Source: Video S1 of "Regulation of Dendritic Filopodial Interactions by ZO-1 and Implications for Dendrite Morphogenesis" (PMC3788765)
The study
The authors culture hippocampal neurons from embryonic day 18 rats, follow their dendrites and the fine protrusions on them (filopodia) in the first week in culture, and test what the scaffold protein ZO-1 does there by raising or lowering its level.

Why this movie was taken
It is part of the basic description of unmanipulated neurons, before any change to ZO-1. Neurons were transfected with an EGFP vector only; EGFP (shown in white on black) fills the cell and shows its shape, and does not mark a particular protein or distinguish axons from dendrites. Single panel, spinning-disc fluorescence in an incubator microscope, 20x lens. One image every 30 min, stated as 3 to 7 days in vitro; about 170 frames at that interval would be roughly 85 h, so the exact start and end times are unsure. No clock, labels or scale bar are visible in the first and last frames.

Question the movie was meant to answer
How do dendrites, their branches and their filopodia behave over these days, and what happens, if anything, when filopodia meet?

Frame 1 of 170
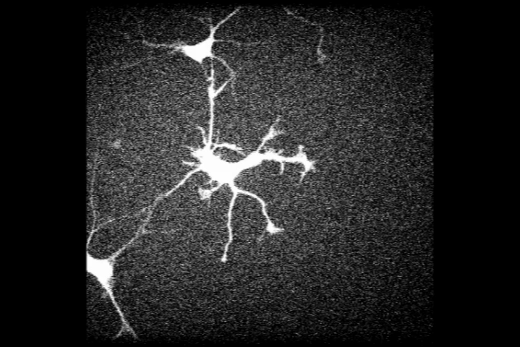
These hippocampal neurons are at the stage when short neurites are becoming a branched dendritic tree. In young neurons generally, microtubules support the shaft, while actin drives the growth cone at its tip and the filopodia along its sides. Filopodia extend and withdraw within minutes, sampling the surroundings; most are lost, and a few that are invaded by microtubules or stabilised by adhesion can become branches. ZO-1, a scaffold linking membrane adhesion proteins to actin, could plausibly act at such contacts. The movie asks how this arbor behaves unmanipulated, and whether meeting filopodia stick, retract or ignore each other. At 30 min per image, many filopodia will come and go unseen.

The central neuron is already polarised in shape: one thick, tapering process, probably a major dendrite, carries side filopodia and a splayed, spiky tip. Two thinner processes share a stem; one ends in a spread growth cone, suggesting active exploration, the other in a compact bulb, perhaps paused or retracting. Short protrusions also fringe the soma. Thin processes link its outline to two other EGFP-filled neurons, but EGFP cannot show whether they adhere or merely cross, nor which is an axon. Untransfected cells, probably numerous, are invisible, so apparently empty ground may hold partners.

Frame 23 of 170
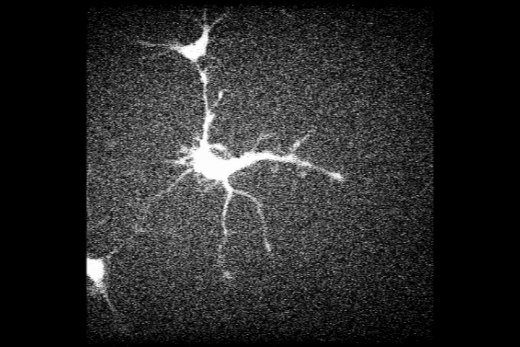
Over about 11 h the central neuron turns exploration into a longer main dendrite. Its splayed tip gives way to a narrow process with a compact end that advances mainly in the first 8 h or so, then little, probably as microtubules consolidate one route. The former tip stays ruffled and spiky, then puts out a new side branch, so growth-cone remnants may seed branches here. The older side branch persists throughout; it looks fainter late, but general dimming makes the loss of faint processes uncertain. Both lower sister processes end farther out than they began.

One site on the longest lower process reaches for its sister repeatedly. A thin bridge spans the gap at about 6-7 h, half an hour later only a ruffled stub is left, and within about 1.5 h a faint thread crosses again before shrinking. That contact does not last, which fits self-avoidance but equally chance turnover; its return at the same place suggests a local site that favours protrusion. The link to the upper neuron opens a gap for several hours and closes again as the central neuron's own process regrows. The process toward the lower-left neuron shortens to a blunt tip early on and later partly regrows, so these links are labile.

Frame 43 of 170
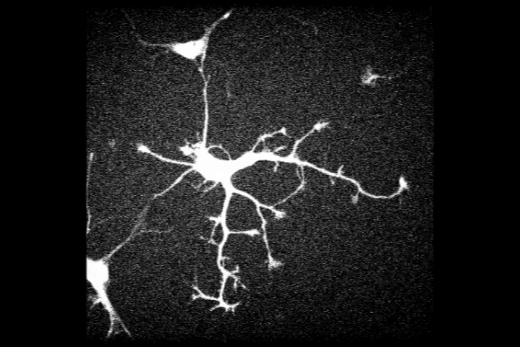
Over about 10 h the central neuron extends its main dendrite and turns a site on the soma into a neurite. A short protrusion in the fringe lengthens steadily into a process with a bulbous growth cone, probably as microtubules enter it. The main dendrite's tip keeps advancing, while the longest lower process gains most of its length early. The sudden wealth of fine branches and filopodia is mostly better detection in a brighter, sharper image, so it does not date a burst of branching.

Twigs really do turn over: the side branch low on the upper process disappears within about 1 h, and others come and go near the upper neuron. The link to that neuron gapes and closes again within about 1 h. The twig between the two lower sisters also bridges them again early on, and is still reaching across at the end, so the same site keeps probing its sibling.

The former growth-cone site sends out a thin process that now touches or crosses the lower sister's side branch. Siblings therefore do not always keep apart, though adhesion is unproven.

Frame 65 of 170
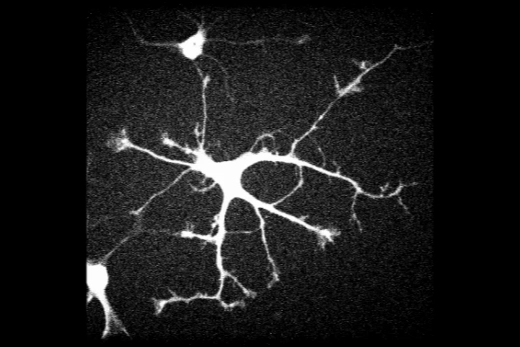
The central neuron shifts growth toward its lower side, and its cell body starts to follow: the soma slides by about half its width toward the base of the lower branches while neighbouring somata move much less. The lower sister's side branch advances about two soma widths in the first 7 h with a broad growth cone, then slows and thickens, probably as it gains microtubules. The main dendrite's tip reaches the edge of view within about 4 h, so its further growth is unknown; behind it the shaft sends out fine twigs.

Sibling contacts have different outcomes. The loop joining main dendrite to sister branch parts twice in the first 3 h, then looks continuous for about 8 h, so chance overlap looks less likely. Where the longest lower process's side branch reaches its sister, its bulb disappears and a thin bridge remains for hours, with occasional gaps. A branch on the opposite side sweeps up to the soma's lower-left process and is off it again half an hour later. Contacts thus neither always hold nor always repel; adhesion or tension may decide.

Farther out, a growth cone from an unseen neuron withdraws, returns and meets the main dendrite's upper branch as that branch lengthens. They now form one nearly continuous, spiky line, but EGFP cannot distinguish adhesion from overlap.

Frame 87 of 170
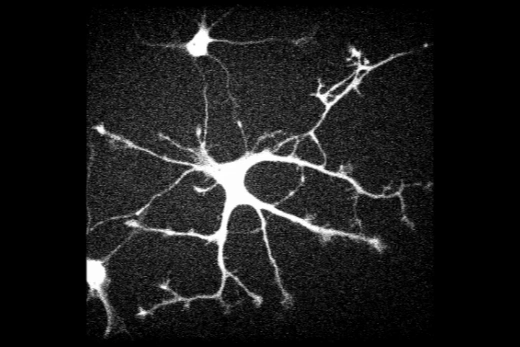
The central neuron keeps adding arbor while its cell body creeps on toward the lower branches, by roughly another third of its width, and the cytoplasm at its old upper edge begins to look mottled. Contacts are remodelled rather than simply kept or lost. The lower sister's side branch bends up to a descending twig of the main dendrite and meets its tip; half an hour after the clearest contact the growth cone has let go, and it then runs on beneath the twig, which touches it again about 4 h later. Adhesion there was probably too weak to hold it.

Other contacts recur. The leftward branch of the longest lower process meets the soma's lower-left process near where it crosses the lower-left neuron's neurite, backs off and meets it again. The lower-left process itself draws back about halfway in one image and has regrown half an hour later. The main-to-sister loop nearly breaks at a bulb, thickens for about 3 h, then ends thin and beaded: about a day old, but not permanently fused.

The outer upper process gains several thin strands to the main dendrite; one detaches and later reconnects, while another now runs toward the soma. EGFP cannot exclude that part of this line belongs to the unseen neuron.

The upper neuron's second process stalls short of the central cell, joins its upper edge through a fine thread, lets go within about 1 h and rejoins by the end.

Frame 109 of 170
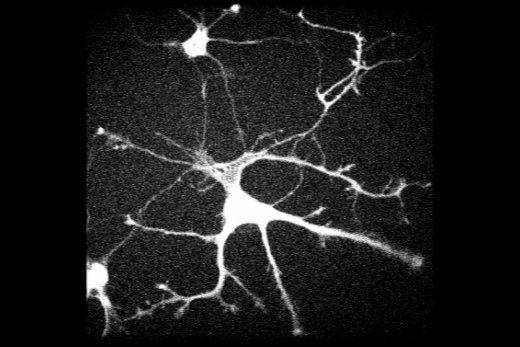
The central neuron's cell body, which had been creeping, now jumps toward the base of the lower branches while neighbouring somata stay nearly in place. It moves more than one soma width over about 11 h, and about two thirds of that within only 3 h, roughly 2.5 to 5.5 h into this interval; afterwards it slows. Its bulk fills the crotch between the lower processes. The old upper soma becomes thin and mottled, probably flattened cytoplasm with EGFP-poor organelles or vacuoles. A slow creep and then a rapid step would fit nuclear translocation driven by microtubule motors and actomyosin, but EGFP does not mark the nucleus, so cytoplasmic redistribution is possible.

As the body arrives, the lower sister and its side branch thicken and lengthen; the side branch had already been growing for hours, so the shift is not what started it. The soma's lower-left process thins. The main-to-sister loop survives as a thread, but the bridge across the crotch disappears as the soma approaches, perhaps absorbed.

Farther out, a twig of the upper-right process becomes a long branch that turns toward the upper neuron. That neuron's lateral process meanwhile reaches a side tip of the same process, in apparent contact for about 3.5 h. Its second process lets go of the central cell and rejoins it several times.

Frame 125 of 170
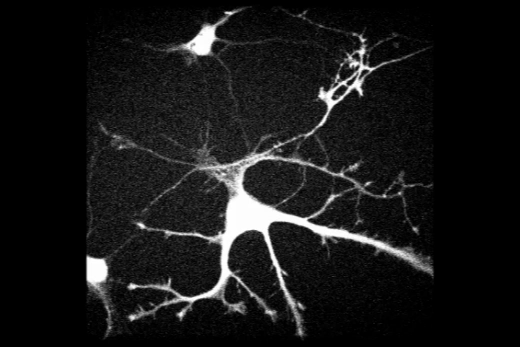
The central neuron's cell body has nearly stopped shifting, and the lower processes stay thick while the main dendrite thins in the later hours. In mouse hippocampal cultures of similar age, the principal dendrite is often replaced by another and the Golgi is repositioned toward the new one (PMC4338060); such a handover is plausible here, but no organelle is marked. The thick lower-right process has grown out of view within about 2 h. The upper-left process and old upper soma dim abruptly within one image as the whole picture changes in contrast and focus, so loss of material there is uncertain.

The lower-right process's short side twig changes little for hours, then within about 1.5 h reaches the main dendrite; its blunt tip becomes a continuous bridge. With the older thread still present, two sibling loops now coexist, though fusion is unproven.

The lower-left twig first swells into a club-shaped growth cone, then elongates rapidly, leaving a spike where the club stood, again suggesting that growth-cone remnants can seed protrusions. Nearby, the leftward branch loses its bulb and fades at its contact, then recovers.

The upper neuron's second process withdraws about halfway with a bulbous tip within 1 h, is back at the central cell half an hour later, slips just short, and rejoins about 2 h after that; much of that bridge therefore came from the upper neuron. Late on, the upper-right arbor erupts in filopodia, forming a mesh.

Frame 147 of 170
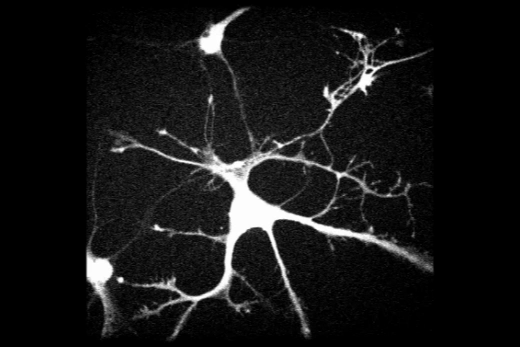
The central neuron keeps its cell body in place and redistributes material, filling some processes while others empty. The upper-left process thickens from about 4 h on before its tip forks, and the old upper soma brightens with it; renewed delivery from the soma is likely, though slow refocusing may add to it. Over the same hours the soma's lower-left process, which leaves from the same base, fades to a barely visible thread, so the two may compete for supply. The twig between the lower branches also thins within about 2 h, while the lower-left twig lengthens until its tip hovers just short of the lower-left neuron's soma.

The newer sibling loop is remodelled: its outward-pointing branch thins, then in the last half hour or so it becomes a smooth, thick arc joined to the main dendrite closer to the soma. A faint thread already ran to that region, so the neuron probably filled one of several trial contacts. The older thread nearly fades beside the main dendrite, and the leftward branch backs away from its partner. Farther out, a long descending twig plants a bulb on the lower-right process for about 3 h.

The upper neuron's second process draws back halfway once and gapes again, each time rejoining by the next image, then stays joined and thickens. The central cell's old upper process meanwhile becomes double-stranded, ending as a bulb-tipped hairpin with a faint thread.

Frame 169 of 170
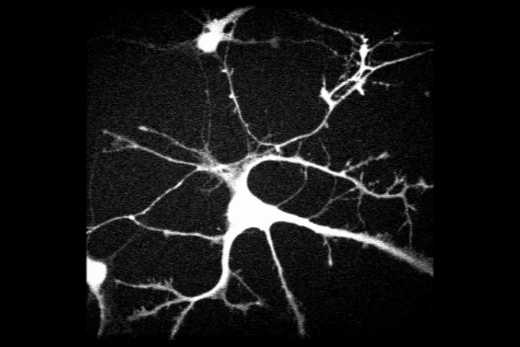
The central neuron refills its lower-left process and remakes a recurring sibling contact. The process fills from its base, its thick front advancing along a faint thread and reaching the leftward branch in about 3 h, probably by transport or regrowth along an existing track, while the upper-left process at the same base thins. The leftward branch meets it, draws back leaving a thread and rejoins about 2 h later. Even then the contact gapes twice in 3 h before closing, in the last half hour, into a smooth Y whose stem runs on past the lower-left neuron. Repeated meeting at one site suggests weak adhesion or a guiding thread; fusion is unproven.

The newer sibling loop loses its thick arc within about 1 h, while the older one recovers, so strengthening is not permanent. The lower-left twig seems to touch the lower-left neuron's soma twice but ends detached.

Within about 3 h the upper neuron's second process lines up with the upper-right process into one smooth arc, and over the next few hours it thickens as links to the central neuron thin. This suggests partner switching or overlapping neurites under tension; EGFP cannot separate them.

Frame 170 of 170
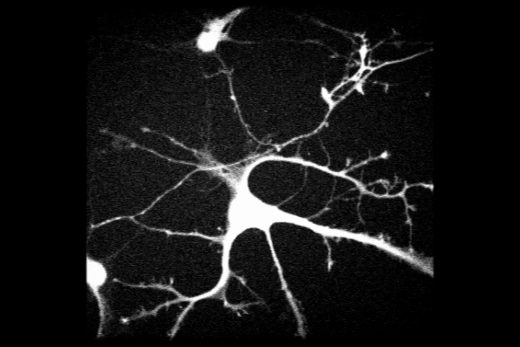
In the final half hour the central neuron keeps its cell body and thick shafts essentially unchanged while its filopodia and fine twigs rearrange. This fits a microtubule-supported framework carrying labile, actin-rich protrusions, although EGFP shows neither polymer.

Between the lower-right process and the main dendrite, the oblique link withdraws to a pointed stub with only faint threads beyond it, and the other link thins but still spans the gap. Farther out, a twig curls until it touches or overlaps its neighbour, and the long descending twig meets the lower-right process with a small widened foot, as it has done before.

The Y-shaped junction persists. The upper neuron's process keeps its smooth arc but loses one of its two upper strands and extends a side filopodium.

Together, unmanipulated protrusions here can meet, hold, release and meet again; contact alone does not decide the outcome. Local adhesion and tension probably contribute, but this movie cannot test ZO-1's role.

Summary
These hippocampal neurons build their arbors by trial: growth cones and filopodia explore, some routes become thick shafts, and others thin or vanish. Microtubules and actin probably divide this work, but EGFP shows neither.

Over about 0–21 h, the central neuron turned a short, splayed main dendrite into a long, thin one, grew its lower branches and raised a new neurite from the soma. From about 21–43 h, growth moved to side branches, sibling processes repeatedly met, held or let go, and the cell body crept nearly one soma width toward the lower branches. At about 45–49 h it moved almost another soma width in some 3 h, leaving mottled cytoplasm behind, then slowed and stopped. The lower-right process thickened and left the field by about 56 h. After that the cell body and main lower shafts stayed stable, while thinner processes emptied and refilled and contacts were rebuilt until about 84 h. Times assume 30 min per frame; brightness and focus change abruptly at frames 42 and 118, so growth at the field edges and fading of thin processes are uncertain.

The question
The movie answers the question partly. Dendrites extend, thicken and thin over hours; branches arise from shafts and former growth-cone sites, and some are lost (frames 1–43). Meeting processes have no single fate. One loop between sibling processes parts at frames 45 and 49, then lasts, with near-breaks, to 170. A newer one thickens at frames 146–147, is thin again by 149 and partly withdraws by 170. The leftward branch touches, retreats (147), rejoins, gapes (158–160, 164, 167) and ends as a Y (168–170). A twig between the two lower sisters bridges, withdraws and bridges again from the same site (frames 13–26, then for hours after 43). Contact therefore permits lasting links but does not guarantee them, and meetings recur at the same places. Many contacts involve branches or growth cones rather than clear filopodia. At 30 min per image, EGFP cannot establish initial filopodial encounters, adhesion, fusion or ZO-1's role.

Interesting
1. The central cell body crept toward the lower branches from about 21 h, then jumped at about 45–49 h (frames 92–98). The lower-right process had advanced fastest before this, at about 21–28 h, and thickened afterwards. A growing dendrite might thus draw the soma, and the soma then feed it; in mouse cultures, principal dendrites are often replaced and the Golgi follows (PMC4338060). The shift and order are clear; nuclear movement and causality are uncertain. Label nucleus, Golgi and centrosome, then locally inhibit myosin or dynein.

2. The soma's lower-left process faded to a thread at about 68–74 h as the upper-left process at the same base thickened, then refilled from its base in about 3 h (frames 150–156) as the other thinned. Thin remnants may keep a track for rapid regrowth, and neighbours may compete for supply. Refilling is fairly certain; the mechanism and the exchange are guesses. Image microtubules with a membrane marker, and sever the thread beforehand.

3. The upper neuron's process joined the central cell, then aligned with the upper-right process in a smooth arc (by frame 153) and thickened. Tension may pull linked neurites into line or let them switch partners. The geometry change is clear; physical linkage is uncertain, since part of the upper-right arbor may belong to an unseen neuron. Use two-colour sparse labelling, laser cutting to test recoil, and electron microscopy.

